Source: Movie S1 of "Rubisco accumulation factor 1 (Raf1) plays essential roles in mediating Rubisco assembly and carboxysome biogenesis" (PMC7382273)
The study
The authors delete the raf1 gene in the rod-shaped cyanobacterium Synechococcus elongatus PCC7942 and test what Raf1 does in Rubisco assembly, in the formation of carboxysomes (protein-shelled compartments that hold the carbon-fixing enzyme Rubisco) and in cell physiology.

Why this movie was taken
It is the live-cell time-lapse used to track the diffusion of Rubisco-containing structures. Left panel: Δraf1/RbcL-GFP cells (raf1 deleted). Right panel: RbcL-GFP cells (raf1 intact, the control). Green is RbcL, the Rubisco large subunit, tagged with GFP. The grey-white signal around the cells is not explained in the text; it is probably a transmitted-light image. Log-phase cells lie on agarose pads under a confocal microscope (63x objective), continuously illuminated with incandescent light. One image every 2 s, 30 frames; the printed clock, in the right panel, runs from 0 to 58 s. Scale bar 2 µm, drawn in the left panel; whether it also applies to the right panel is not stated.

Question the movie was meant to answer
How is the RbcL-GFP signal arranged in cells of each strain, and how, if at all, does it move over about one minute?

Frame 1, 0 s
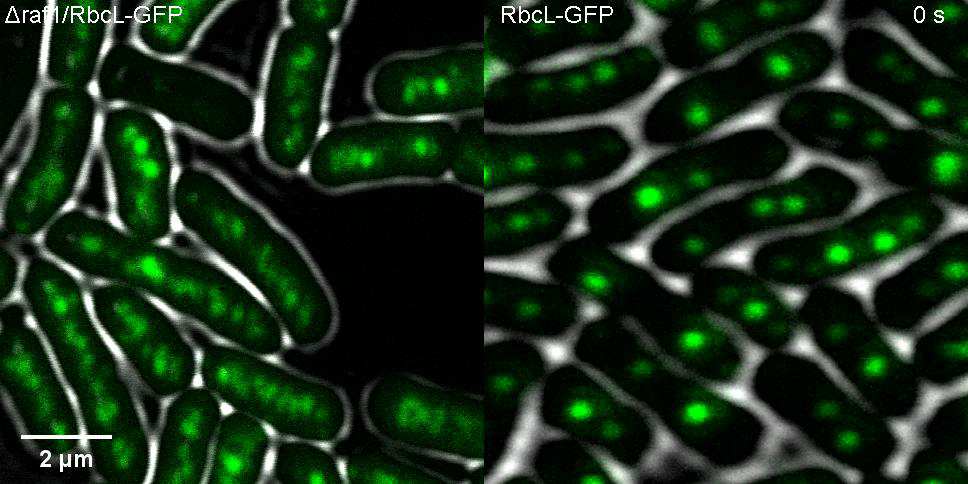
These rod-shaped cyanobacteria fix carbon with Rubisco, which they normally pack into carboxysomes. From other work, eight large subunits (RbcL) and eight small ones (RbcS) form the enzyme: Raf1 holds RbcL dimers together as the octameric core builds, then RbcS displaces it. The scaffold protein CcmM condenses Rubisco, and a protein shell encloses it with carbonic anhydrase, which turns bicarbonate into concentrated CO2. The McdA/McdB system spaces carboxysomes along the nucleoid. The experiment asks where RbcL goes, and how freely it moves, without Raf1. RbcL-GFP reports the subunit's location, not whether it is assembled or active.

In control cells, RbcL is concentrated in a few compact, rounded foci, often spaced along the long axis, with little signal in the cytoplasm, as expected if most Rubisco is packaged in carboxysomes. In Δraf1 cells, RbcL is spread through the cytoplasm, with many small, weak, poorly bounded patches mostly along the cell's middle. Packaging therefore looks impaired but not abolished: some cells hold bright foci, while one shows almost only faint diffuse signal. The patches could be small carboxysomes, unenclosed Rubisco clusters or assembly intermediates. A single frame cannot separate these or show mobility; loosely held material should shift more than full-sized carboxysomes.

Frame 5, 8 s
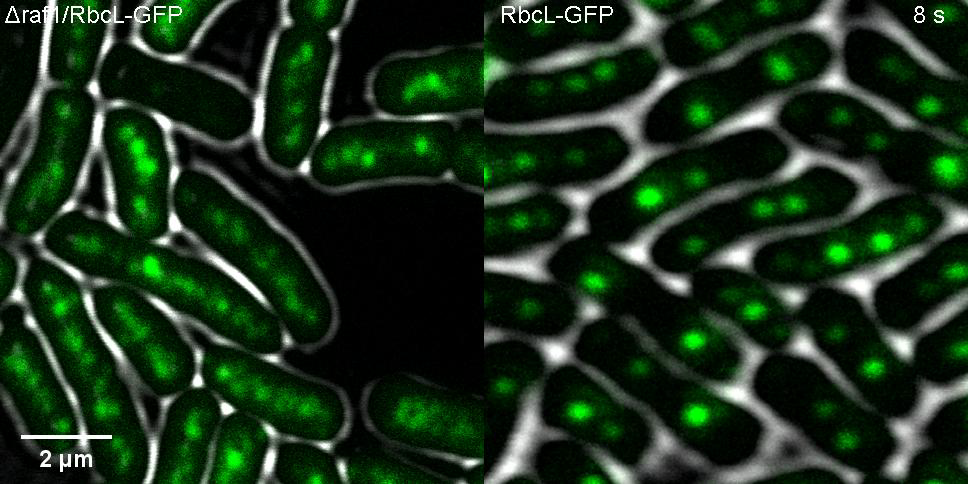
Within seconds, the weak RbcL assemblies in Δraf1 cells change position while control carboxysomes hold theirs. In the Δraf1 cell near the upper edge of the empty area, separate spots draw into a connected arc by 8 s. In the cell just below it, a broad patch beside a bright focus resolves into two spots. Along the middle of other mutant cells, the chain of patches rearranges from frame to frame. Not everything is loose: the bright focus in the long mutant cell barely moves. In control cells, foci keep their order and spacing, including closely paired ones, and only jitter slightly.

This fits size-dependent mobility: in other bacteria, the crowded cytoplasm slows large particles far more than small ones. Mutant patches are therefore probably smaller or less firmly held, perhaps with weaker McdA/McdB positioning. The apparent joining need not be fusion, since particles can overlap or drift through focus, and noise affects weak patches more. Eight seconds shows no net shift between diffuse and packaged RbcL.

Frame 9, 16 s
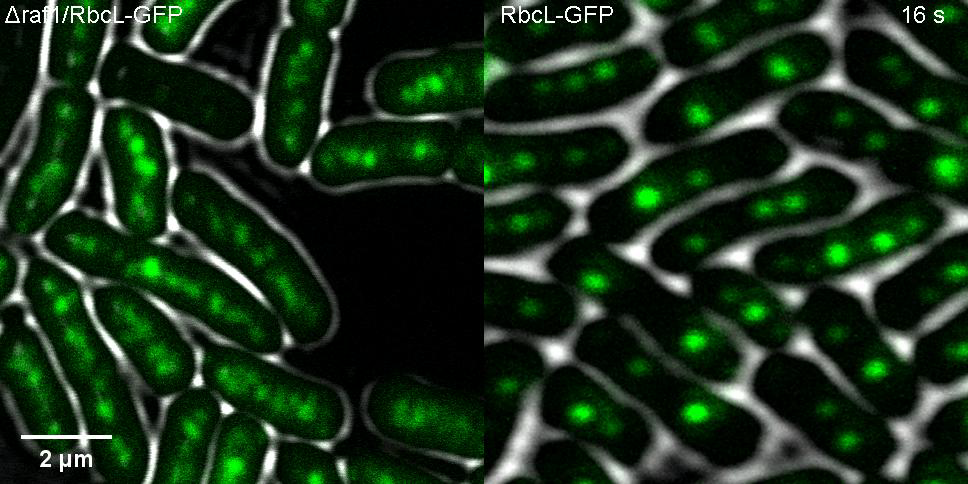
The weak RbcL assemblies in Δraf1 cells keep rearranging, and the change is reversible. In the cell near the upper edge of the empty area, the connected arc resolves back into a short row of spots in the same order, so the earlier joining was probably overlap or transient contact, not lasting fusion. In the cell at the lower edge of the empty area, a ring-like group opens on one side. Patches shuffle locally without a common direction, which suggests thermal motion in a confined space. Thylakoid membranes, known to line the cell periphery, and crowding around the nucleoid could keep them near the middle.

The long mutant cell offers an internal comparison. Its bright focus stays put, and two weaker spots farther along keep their places on the cell axis to within about 0.2 µm, while the band between them and the bright focus changes shape. Mobility therefore differs among assemblies inside one cell, which points to their size or attachment rather than to a more fluid cytoplasm throughout. Control foci still only jitter, and close pairs stay separate, as expected for large, enclosed carboxysomes.

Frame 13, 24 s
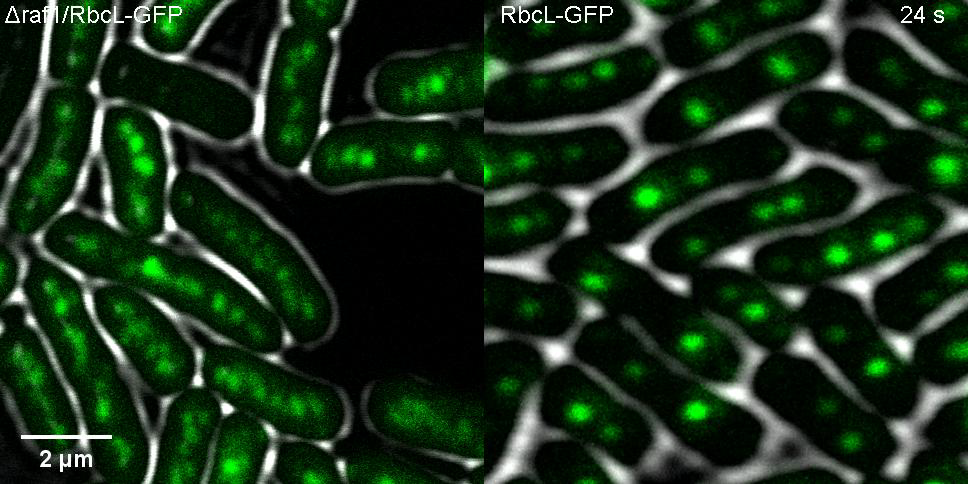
Many Δraf1 RbcL assemblies keep rearranging by short, local shifts with no common direction. In the plump cell below the long mutant cell, two broad patches turn into a row of smaller spots, then an irregular cluster, although the brightest spot, at the far end, holds its place. In the cell to its left, separate patches in the middle draw into a streak along the cell axis.

Mobility is not uniform, however. Toward one end of the long cell, weak spots become more distinct and keep their order and spacing, roughly half a micrometre apart, while only the band beside the bright focus changes shape. The assemblies probably vary in size, or some are still held by the nucleoid or McdA/McdB. In other work, McdB is recruited through carboxysome shell proteins (PMC6328274), so the second option would need at least some shell on these bodies. Brighter mutant foci, such as the close pair in the short cell above, shift by only about 0.1 µm, partly with the cell itself, so some packaging without Raf1 may yield relatively immobile bodies.

The nearly empty mutant cell forms no bright focus. Control foci still only jitter.

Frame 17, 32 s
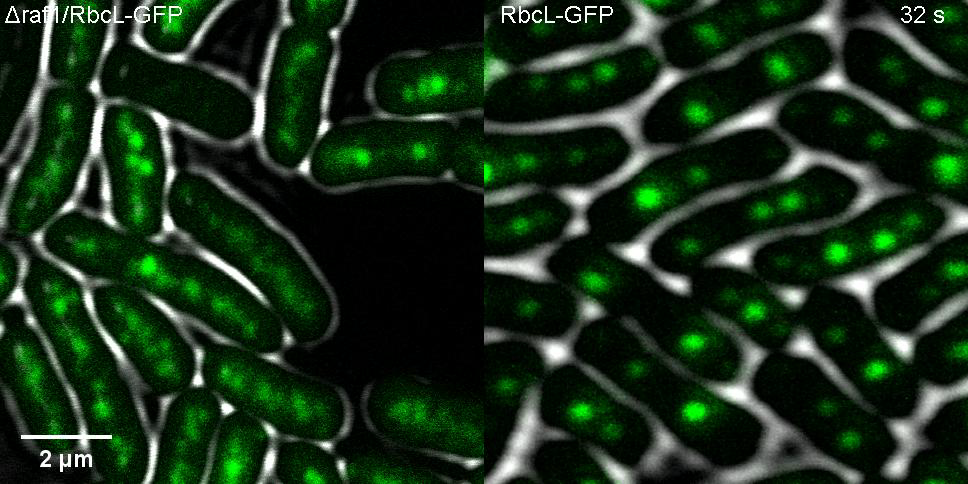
The weak RbcL assemblies in Δraf1 cells keep shuffling over roughly 0.1–0.2 µm, and some firmer bodies move a little too. In the cell directly bordering the top of the empty area, the bright focus that has been there from the start leans about 0.1 µm toward its weak neighbours, and by 32 s they overlap it as one broad patch. The separate focus farther along that cell barely moves. Such steps are below the resolution limit, so this is probably overlap or contact, and the earlier reversals argue against assuming fusion.

In the long cell, the band beside the stationary bright focus thins, so that a spot about 1.1 µm from it stands out. The outer spots of the row blur after about 28 s, but the innermost of them keeps its place. Order is thus partly preserved along this chain, as expected if some assemblies are held or caged around the nucleoid while others drift.

In the short cell, the lower of the two bright foci separates into two unequal spots from about 28 s, so it probably contains more than one body.

Control foci, including dim ones and close pairs, keep their positions apart from jitter. This suggests that size or anchoring, not brightness alone, sets mobility.

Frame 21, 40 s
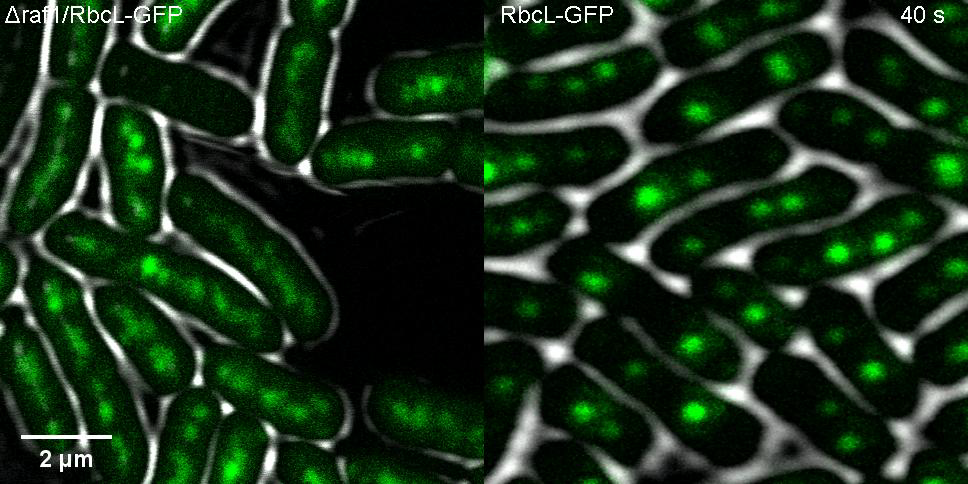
RbcL assemblies in Δraf1 cells meet and separate again, so their contacts are not lasting. In the cell bordering the top of the empty area, the bright focus that overlapped its weak neighbours at 32 s moves back about 0.1 µm by 40 s, and the neighbours reappear as a row beside it. The separate focus farther along that cell barely moves. This strengthens the case for overlap or transient contact. From other work, CcmM and Rubisco form condensates in vitro that can fuse, although Rubisco inside them hardly exchanges (PMC8580825); had droplets coalesced here, they would be expected to stay merged.

The plump cell below the long cell shows the reverse: its row of spots gathers into two groups by 36 s, and the one nearer the far end is a broad, rounded patch at 40 s. That patch is centred on the spot that has held its place there, so it is probably this body with loose neighbours against it rather than a new carboxysome.

In the long cell, the bright focus and two weaker spots along the chain keep their positions while the fainter material between and beyond them changes shape. Control foci only jitter. Mobility therefore still follows the kind of assembly.

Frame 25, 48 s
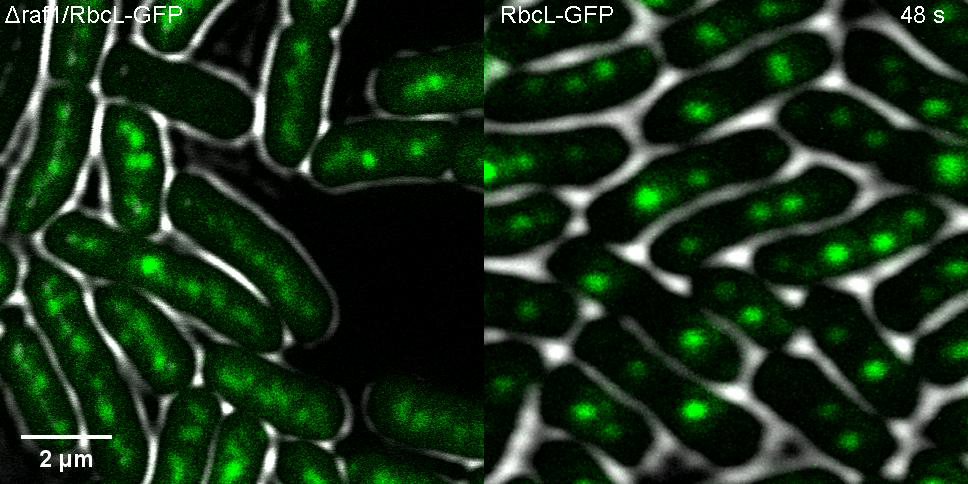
Weak RbcL assemblies in Δraf1 cells keep dispersing and regrouping around steadier bodies. In the cell bordering the top of the empty area, the bright focus stands clear by 44 s because its weak neighbours have drawn away and spread into a faint, uneven haze toward the pole. The focus itself moves by less than 0.1 µm, and the one farther along the cell again holds its place. The neighbours have therefore neither merged with it nor visibly fed it; some may also have drifted out of focus.

In the plump cell, the rounded patch of 40 s lengthens into a streak joined to its neighbour by 46 s, with the compact spot still at the far end. Such rapid reshaping supports loose particles around one steadier body rather than a new carboxysome.

In the short cell, the two spots within the lower bright focus lie side by side and nearly equal in brightness at 44 s, about 0.35 µm apart, and stay resolved to 48 s. Even brighter mutant foci can thus be small groups with slight internal movement. The long cell's bright focus stays fixed, and control foci only jitter.

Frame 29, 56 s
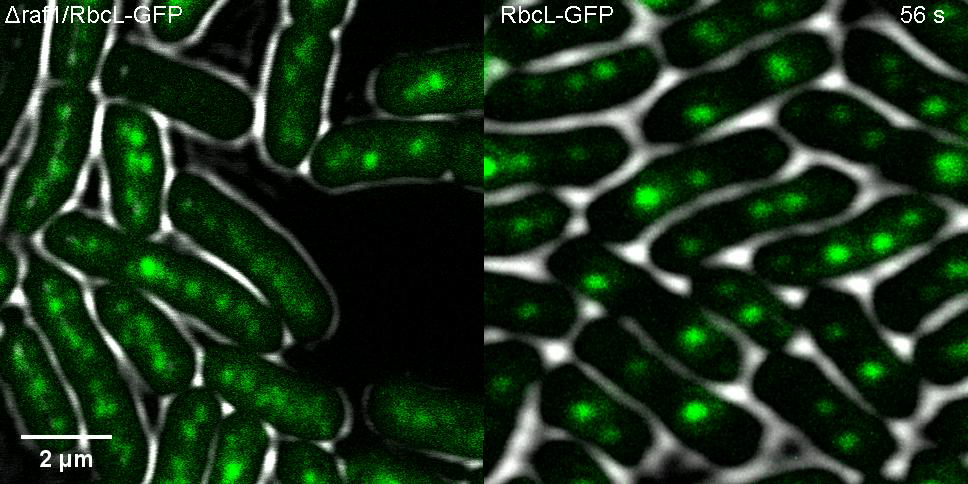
Weak RbcL assemblies in Δraf1 cells still wander locally without building stable bodies. In the cell bordering the top of the empty area, the bright focus stays compact from 50 to 56 s while the weak material beside it remains a shifting haze, and the focus farther along holds its place. In the plump cell, the earlier streak breaks into smaller spots around the steadier one at the far end.

In the long cell, the chain beside the fixed bright focus is a clear row of spots again by 54–56 s. Its two most distinct members lie about 1.1 and 1.8 µm from the bright focus, as they did at 40 s, so this is the same row sharpening rather than a new chance arrangement. Such lasting positions could reflect residual McdA/McdB positioning or caging by the nucleoid; the movie cannot separate these.

The short cell's two side-by-side spots stay resolved throughout, so that brighter focus is probably a lasting pair of neighbouring bodies rather than a loosely rearranging group.

Control foci only jitter. Without Raf1, then, much RbcL sits in small assemblies, many of them mobile and some held in place, though their composition and shell status remain unknown.

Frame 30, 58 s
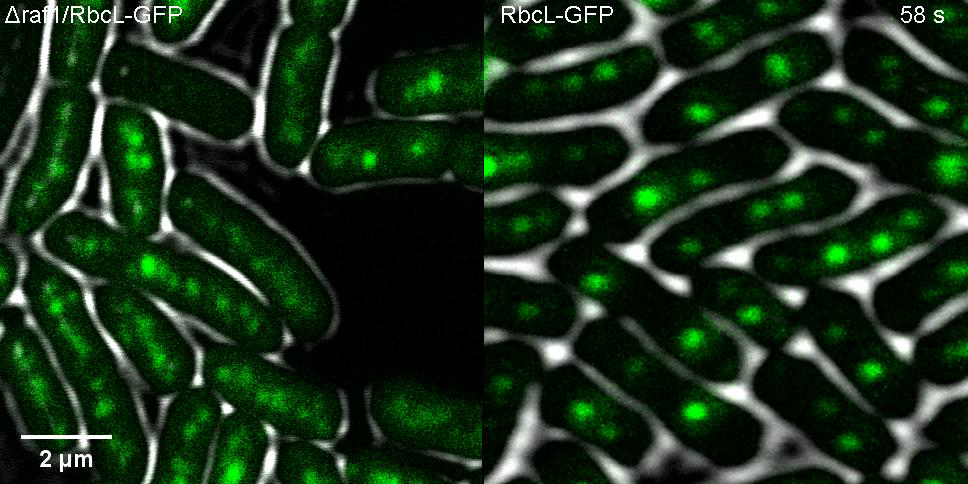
In this last 2 s, the weak RbcL assemblies in Δraf1 cells make one more round of small local rearrangements. In the plump cell, separate clusters link into a streak along the cell axis, while in the cell to its left a lobed patch rounds into a compact spot; changes this small in one interval are close to image noise. By contrast, the long cell's row of spots keeps its order and its bright focus stays put. The bright focus in the cell bordering the top of the empty area remains compact, as it has all along, and control foci only jitter.

Over the minute, Rubisco packaging and mobility differ together. Weak to medium mutant assemblies shift by about 0.08 µm in 2 s and 0.12 µm in 12 s, against about 0.05 and 0.06 µm for control foci of similar brightness, if both panels share one scale. Δraf1 RbcL is split among diffuse signal, small confined assemblies that are mostly mobile, and a few steady foci. Raf1 loss probably limits the supply of assembled Rubisco that CcmM can condense, leaving smaller or incomplete bodies. The movie cannot show this directly: GFP does not distinguish assembled from unassembled RbcL, shells are unlabelled, and new carboxysomes take hours to grow and close (PMC3762834).

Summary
Synechococcus fixes carbon with Rubisco. From other work, Raf1 helps build its RbcL core (PMC9485235), CcmM condenses the enzyme, and a protein shell encloses it as a carboxysome. In control cells, RbcL stays in compact foci with little cytoplasmic signal, and these keep their order and spacing from 0 to 58 s with only slight jitter. In Δraf1 cells, RbcL is split among diffuse signal, many small, weak assemblies along the cell's middle, and a few bright foci. Many weak assemblies shift locally with no common direction, by about 0.12 µm in 12 s against about 0.06 µm for control foci of similar brightness. In the cell bordering the top of the empty area, one bright focus persists throughout: it leans against its weak neighbours by 32 s, moves back by 40 s and stands clear of them from 44 s. The long cell's bright focus stays put, and two of its weak spots also keep their places along the cell. Raf1 loss probably leaves too little assembled Rubisco for normal packaging, so small particles wander in a confined space. No lasting new carboxysome is evident.

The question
The movie answers clearly in qualitative terms how RbcL is arranged and whether it moves. The 0 s frame shows discrete foci in control cells, against diffuse signal and weak patches in Δraf1 cells. Across the minute, mutant patches rearrange over roughly 0.1–0.2 µm while control foci, bright mutant foci and some weak mutant spots largely hold position. It answers only partly how fast they move: patches merge optically, single 2 s steps are close to image noise, particles may leave focus, and the control panel's scale is not stated. It does not show whether RbcL is assembled, active or shell-enclosed, or why mobility differs.

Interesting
1. A single Δraf1 cell can hold steady bodies beside shifting ones: in the long cell, a fixed bright focus and two weak spots about 1.1 and 1.8 µm from it, with changing material between. Particle size or anchoring, rather than cytoplasmic fluidity, probably sets mobility (fairly confident). In other work McdB is recruited through shell proteins (PMC6328274), so tracking with labelled shell protein and McdB, with and without McdA, would separate the two.

2. Mutant assemblies meet and part without lasting merger, as in the arc at 8 s that is a row of spots by 16 s and the bright focus that touches its neighbours at 32 s and is clear of them by 44 s. CcmM–Rubisco droplets can fuse in vitro (PMC8580825), so these bodies may be shell-coated or gel-like, but unresolved overlap or focus drift could look the same (low to moderate confidence). Faster three-dimensional super-resolution imaging, photobleaching recovery and electron tomography would test this.

3. Δraf1 cells differ widely: one stays nearly empty of RbcL signal while neighbours hold bright foci. Raf1-independent assembly may succeed unevenly, or unassembled RbcL may be degraded; this cell could also be unhealthy or express little RbcL-GFP. The difference is clear, its cause uncertain. Lineage imaging with a viability marker and an rbcL promoter reporter, plus raf1 complementation, would help.

